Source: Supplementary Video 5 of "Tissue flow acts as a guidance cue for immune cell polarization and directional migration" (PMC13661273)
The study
The authors culture pieces of Xenopus laevis embryos (anterior ventral blood island explants, cut out at about stage 18) on fibronectin-coated dishes. Embryonic myeloid (EM) cells, the first immune cells of the embryo, come out of the central mesoderm and move within a sheet of ectoderm that spreads over the dish. The study asks what affects the shape, polarity and direction of these cells.

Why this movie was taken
It is part of the comparison of EM cells inside the ectoderm with EM cells outside it. EM cells express GFP-tagged myosin light chain (GFP-MLC), shown in inverted grey, so darker means more signal. The ectoderm is not described as labelled here. Single panel, near the edge of an explant; no line marks the edge in the first and last frames. A yellow arrowhead points at one cell in the first frame; the text does not explain it. Airyscan confocal, 40x oil lens; the clock runs from 0 to 1410 s over 95 frames, about 15 s apart. Scale bar 20 µm.

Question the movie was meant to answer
Where is myosin light chain within an EM cell, and does its distribution depend on whether the cell is inside or outside the ectoderm?

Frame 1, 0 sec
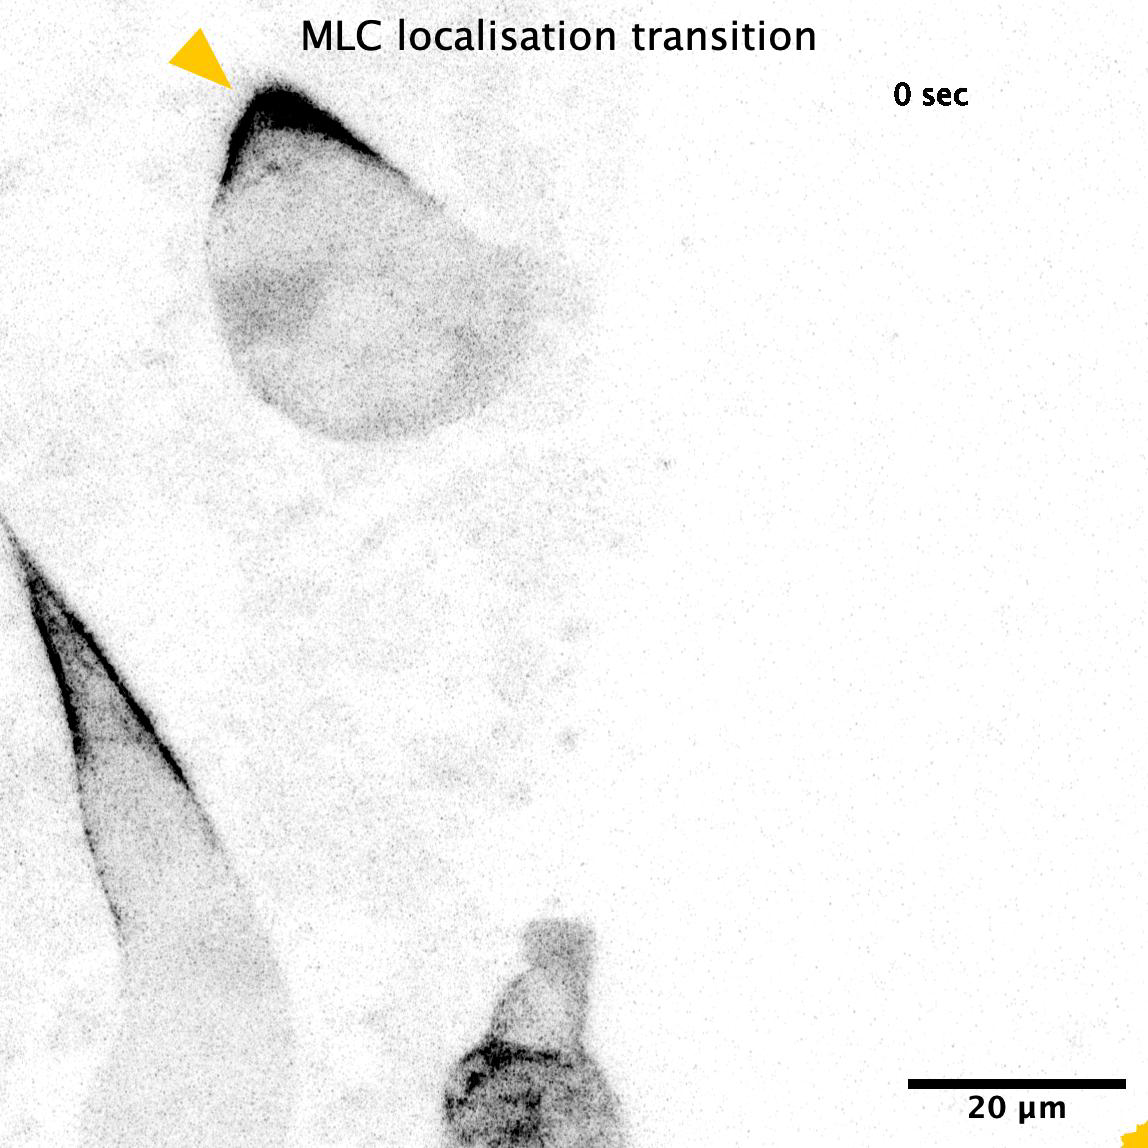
Embryonic myeloid cells are the frog embryo's first immune cells, and here they move within a sheet of ectoderm spreading over fibronectin. GFP-MLC reports where myosin II, the actin-based motor, gathers. In many migrating cells, myosin II contracts the rear cortex, pulling in the tail and pushing the cell body forward, while the front stays low in myosin and free to protrude. The movie asks whether a cell keeps this arrangement when it is no longer surrounded by ectoderm.

At the start, two cells are strongly polarised. The marked cell concentrates MLC in a cap at its pointed end, while its broad, rounded body has only diffuse signal and spreads faintly on the side toward the empty dish. Its longer neighbour lines both flanks of its tapering end with MLC, and the signal fades toward the wide end. These narrow ends are probably contractile rears, though one frame cannot show direction of travel. The third cell, partly in view, differs: MLC is patchy over its body, with a band at the base of a blunt, MLC-poor protrusion.

Faint background ends just beyond the marked cell, probably marking the unlabelled ectoderm's edge. If so, that cell is still inside but close to leaving, and the third lies at the border.

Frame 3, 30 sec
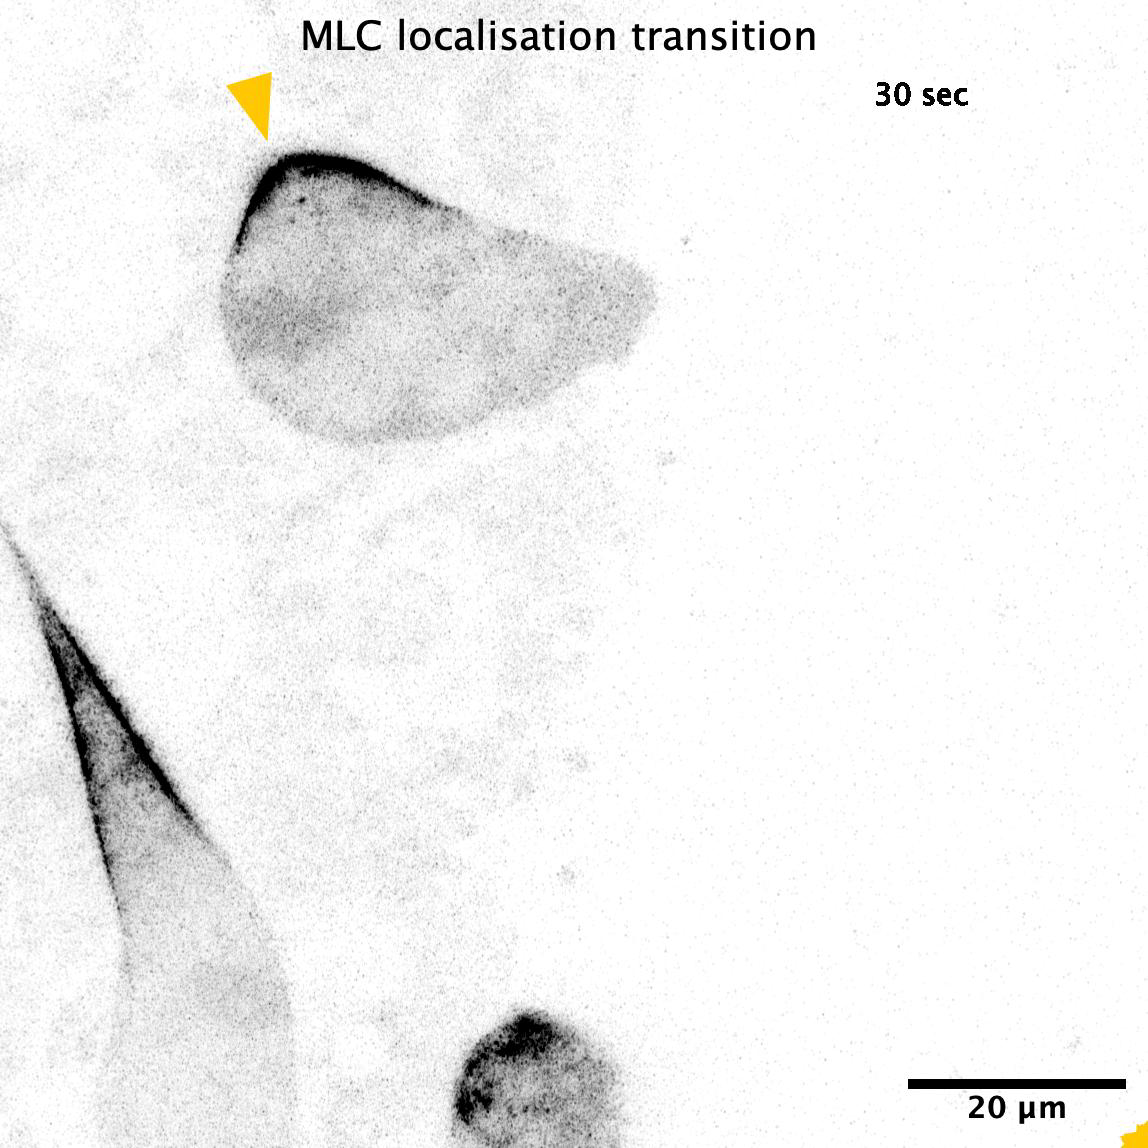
The marked cell is retracting its myosin-rich end, which supports reading that end as the contractile rear. The pointed end withdraws about 6 µm in 30 s and blunts as its thick MLC cap becomes a thinner cortical band. Meanwhile a protrusion without any MLC band extends about 5 µm toward the dish, just beyond where the faint background ends, so the cell has probably begun to cross the ectoderm's edge. The protrusion is slightly fainter than the body at 15 s but as bright by 30 s, so it lacks a contractile cortex rather than MLC itself. The opposite flank hardly moves, so the cell is turning toward its new front. Contraction may help push cytoplasm forward, though actin assembly could also drive the advance.

The longer neighbour's MLC-lined flanks shift toward its wide body, leaving a thinner tail, also consistent with a rear.

The third cell loses its protrusion within 15 s; MLC concentrates in the remaining stub, then caps the rounded body. Such rapid retraction, with MLC first at the base, suggests a bleb being pulled back by a rebuilt cortex.

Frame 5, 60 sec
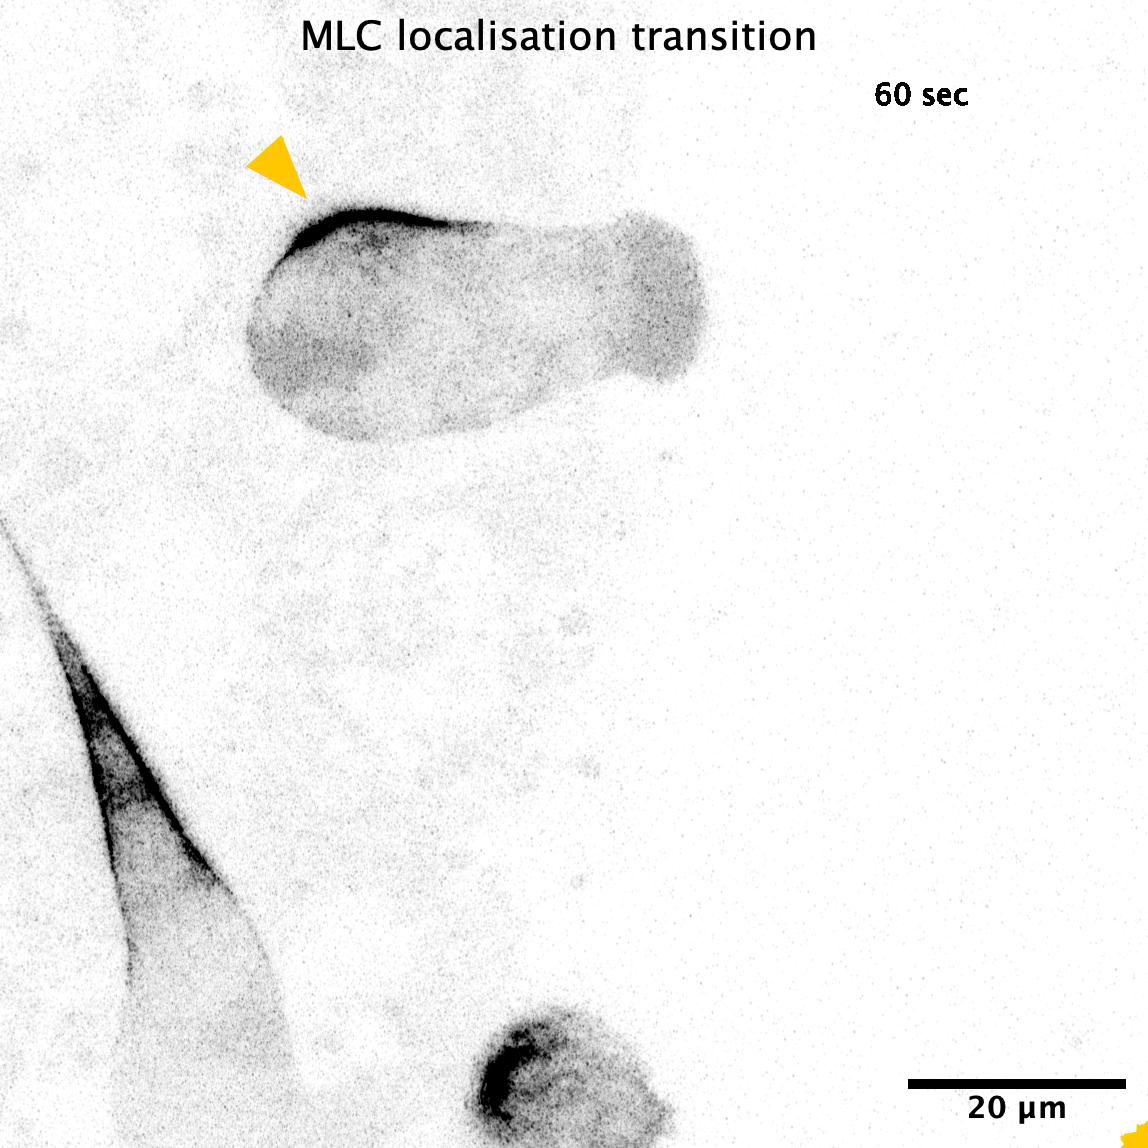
The marked cell is now pushing its front out of the ectoderm, and the part outside spreads. Its tip gains nearly 5 µm, mostly in the first 15 s, and broadens from a taper into a blunt head about 15 µm wide, with a slight neck near the presumed ectoderm edge. Release from confinement could explain the widening, though actin-driven spreading is also possible. The head has no cortical MLC band, yet its diffuse signal rises to nearly 1.5 times the body's. The cell may simply be thicker or better in focus there, so this need not mean that myosin is recruited to the front.

The MLC band stays on the flank still inside. That flank moves inward another 5 µm and flattens, so myosin has not yet relocated to suit the new front.

The longer neighbour keeps drawing its MLC-lined flanks forward, leaving more thin tail behind.

The third cell gathers MLC into a crescent on its ectoderm-facing side while its other side extends toward the dish, consistent with contraction opposite a weaker cortex.

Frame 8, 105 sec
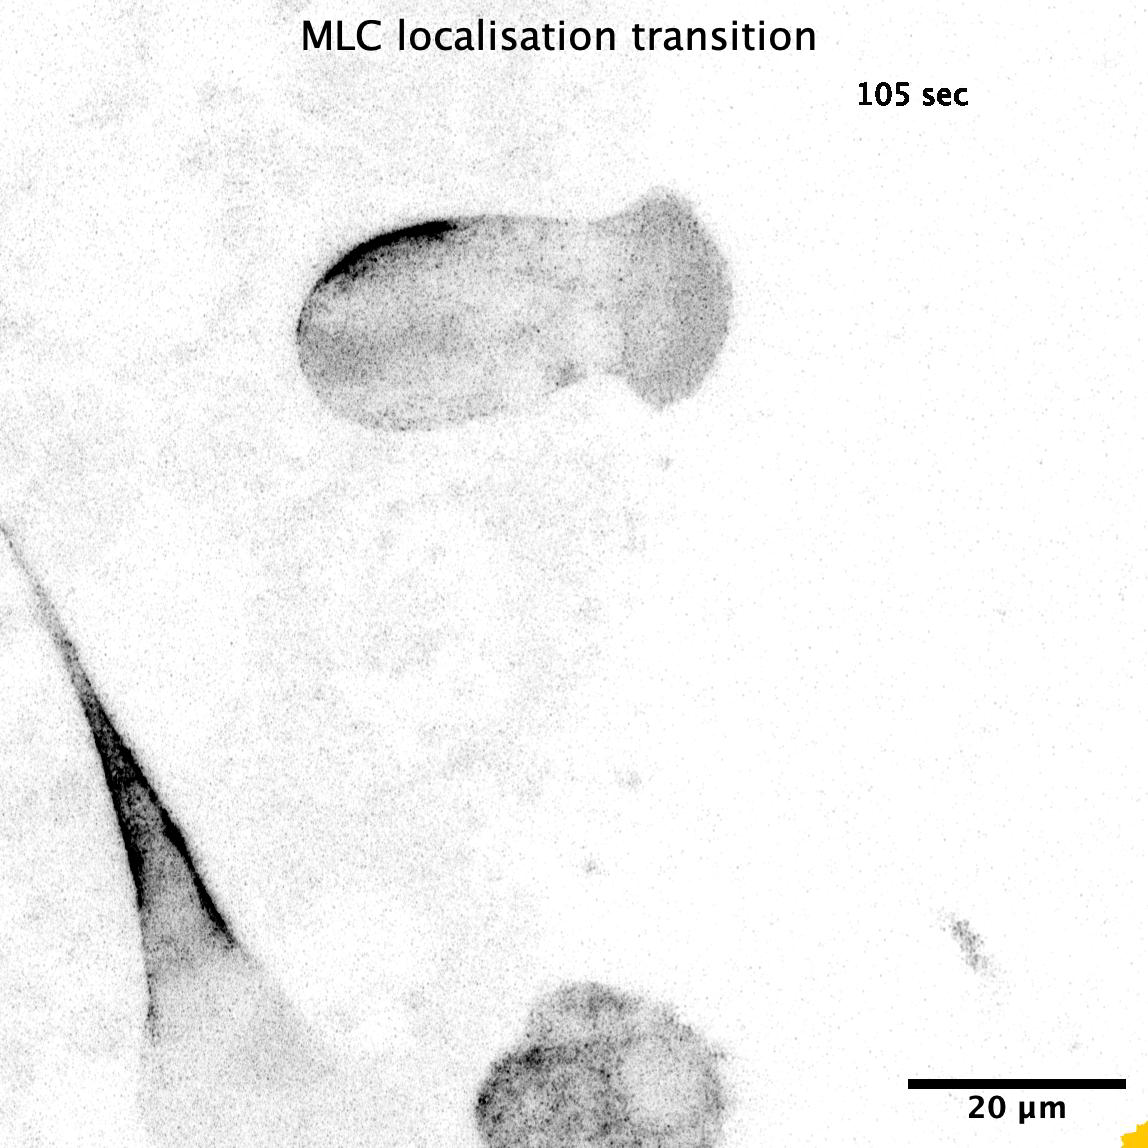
The marked cell keeps moving out through the ectoderm's edge, and its rear is now catching up with its front. Its back advances steadily by about 4.5 µm in 45 s, against about 2.5 µm at the tip, so the cell shortens slightly. The part outside widens from about 15 to 20 µm, with flared corners, while the neck stays near the presumed edge as the cell passes through. That fits a local constriction by the ectoderm followed by spreading on fibronectin.

The MLC band still holds one flank but now wraps obliquely around the trailing corner, with a thin extension along the back. Myosin is therefore beginning to line up behind the new front, either by sliding within the cortex or by new recruitment. The head still has no MLC band.

The longer neighbour keeps advancing its MLC-lined flanks.

The third cell's crescent disperses within 30 s; an MLC-poor bulge then appears with an MLC arc at its base, probably another bleb, so this cell's polarity was short-lived.

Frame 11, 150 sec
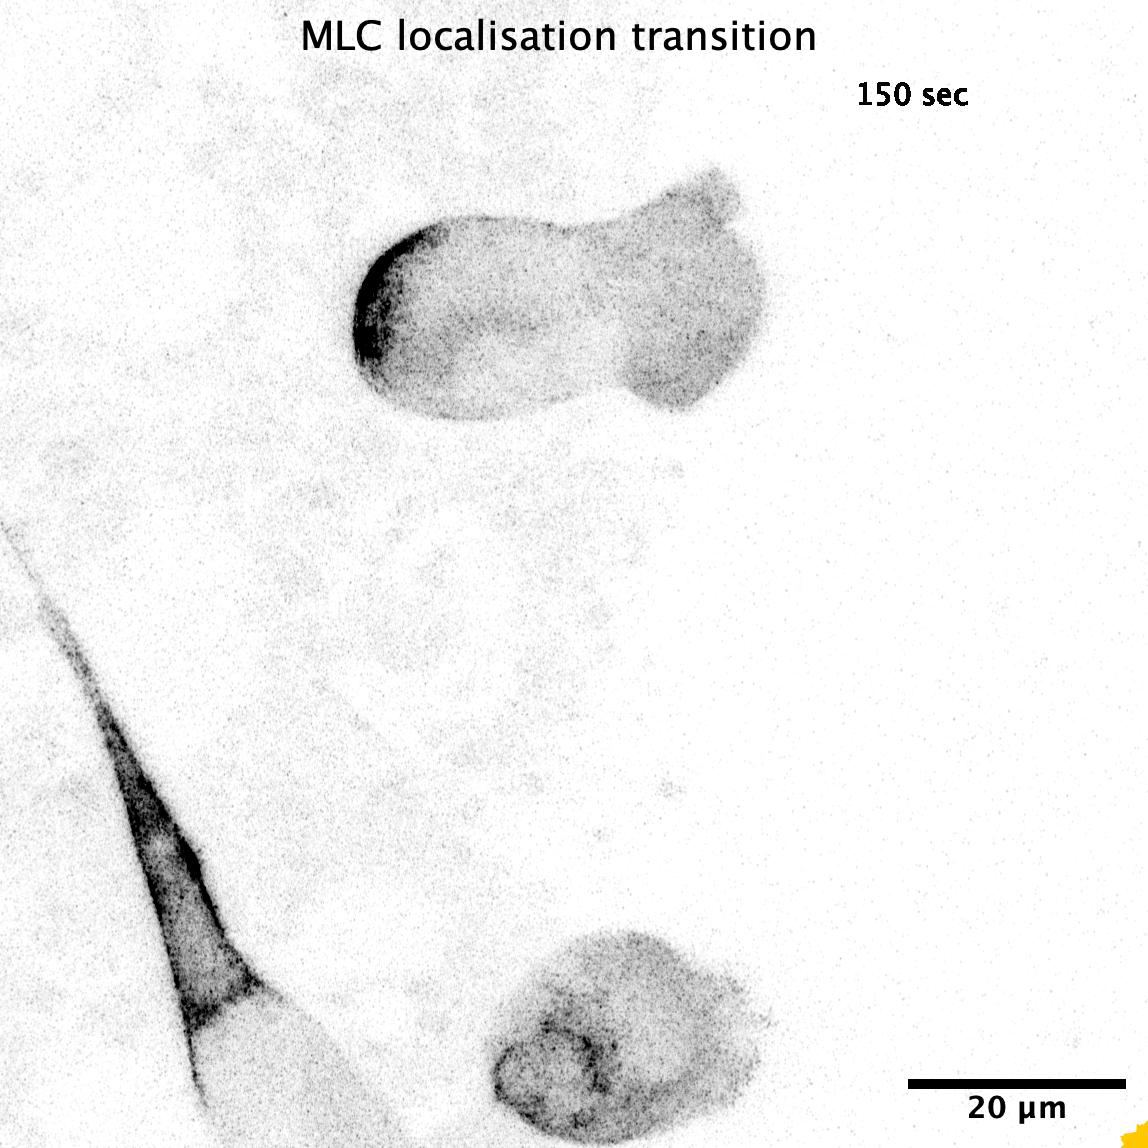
The marked cell now has its myosin almost directly behind its front, which is the usual arrangement for a migrating cell. Over 45 s the MLC band rounds the trailing corner into a thick cap on the back, leaving only one rear corner uncovered. The band's forward end hardly moves over the dish while the cell advances past it, which favours rearward cortical flow, though recruitment probably adds to the thickening. The back advances steadily by about 5 µm; the tip gains about 3 µm and then stalls, so the cell shortens again. Rear contraction may be driving this catch-up. The head still lacks a cortical band, its diffuse signal evens out with the body's, and one corner sends out a small MLC-poor lobe.

The longer neighbour builds a band of MLC across the junction between its narrow rear and wide body, perhaps a contractile ring squeezing contents forward.

The third cell's bulge persists and merges into the body while the arc at its base breaks up. MLC then encloses a rounded, ectoderm-facing region opposite a ragged, MLC-poor edge.

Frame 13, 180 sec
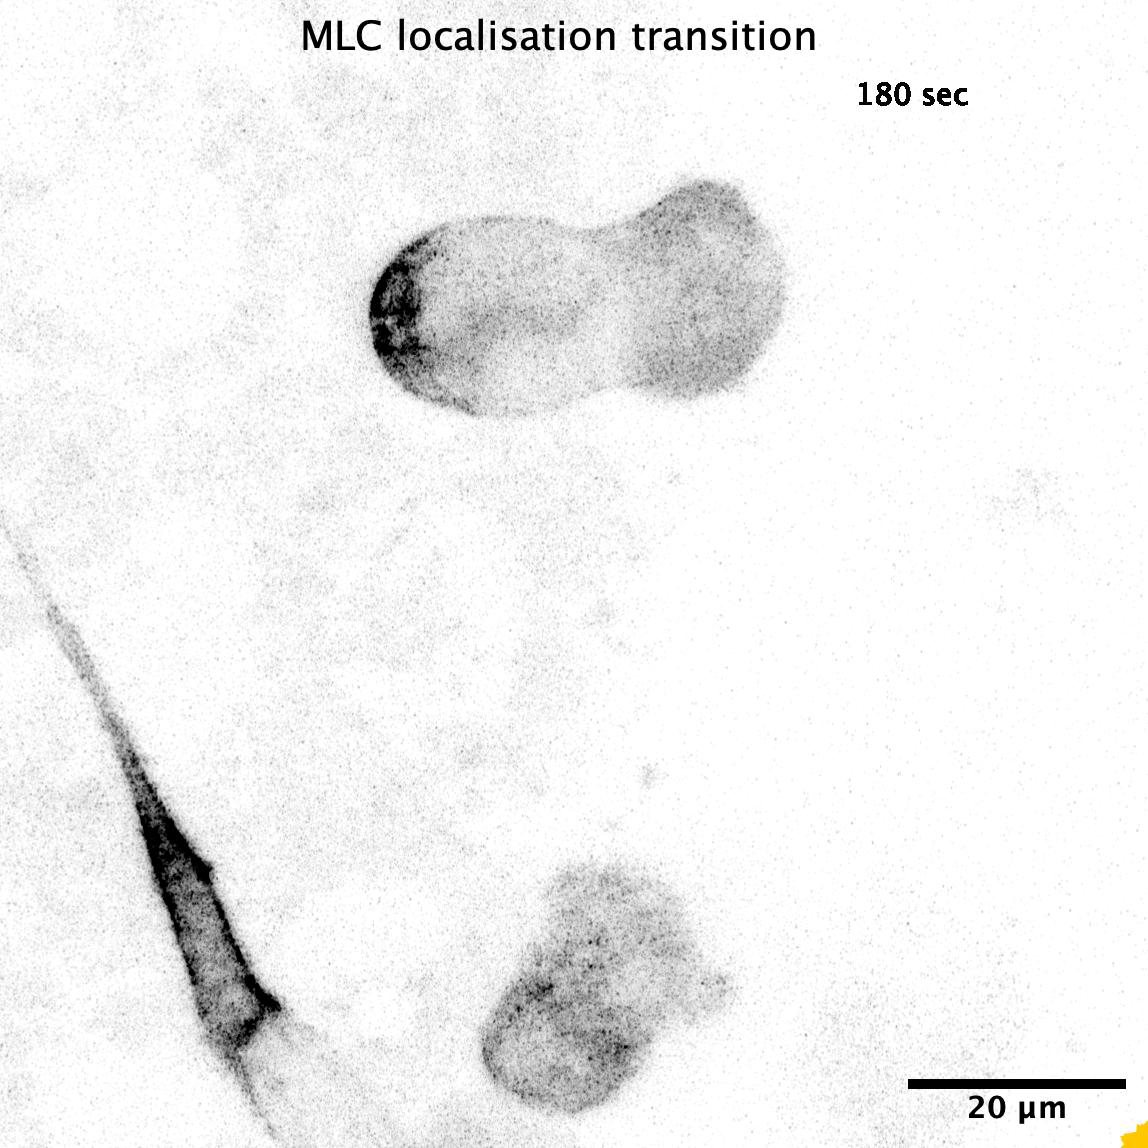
The marked cell has settled into the usual migrating layout, with myosin centred on the back and opposite the front. The back advances steadily by about 1.5 µm; the tip stalls for 15 s, then gains nearly 2 µm, so the cell is no longer shortening. The cap's smooth edge breaks into a patchy meshwork reaching farther inward, while a thin MLC line covers the last free rear corner. The mesh may reflect contraction clustering actomyosin, or a tilted cortex viewed partly face-on. The corner lobe merges into the head, whose front becomes smoothly rounded.

The longer neighbour's myosin band moves about 2.5 µm toward the wide body and shortens from roughly 7 to 5.5 µm, with the body narrowing beside it. This strengthens the constricting-ring idea.

The third cell's MLC enclosure disperses within 15 s, leaving patches in its rounded, ectoderm-facing part. The cell then retracts most of its dish-facing side and extends a blunt, MLC-poor protrusion about 6 µm along the border, redirecting without a stable myosin rear.

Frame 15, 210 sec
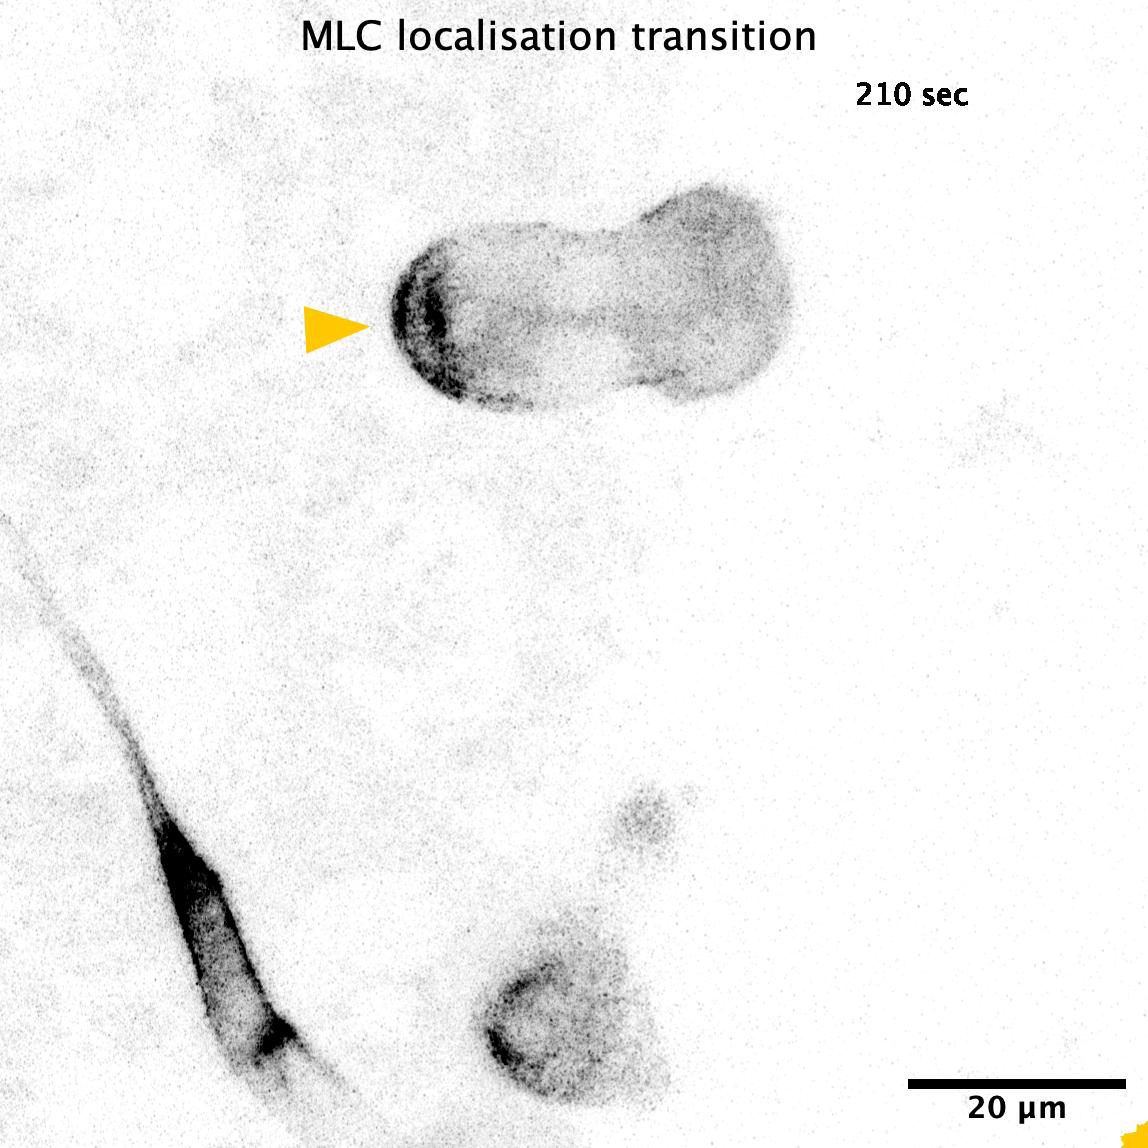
The marked cell is still pulling in its rear faster than its front advances: the myosin-rich back moves steadily forward by about 2 µm while the tip gains only about 0.5 µm, so the cell shortens again. The rear mesh separates into two dense MLC arcs, one on the back edge and one 3-4 µm farther in, and extends along the previously sparse rear corner. Contraction may be gathering actomyosin into bundles. Short MLC lines also appear on both sides of the neck, possibly cortex recruited or tightened where the ectoderm squeezes the cell. The leading edge remains free of a band.

The longer neighbour packs MLC more densely where its tail meets its body. Its transverse band collapses into a patch on one flank without closing off the cell, which weakens the contractile-ring idea.

The third cell's lobe along the border fades within 15 s, by retracting or lifting out of focus, as MLC rebuilds an arc facing the ectoderm. A faint spot beyond it could be a protrusion tip or a fragment.

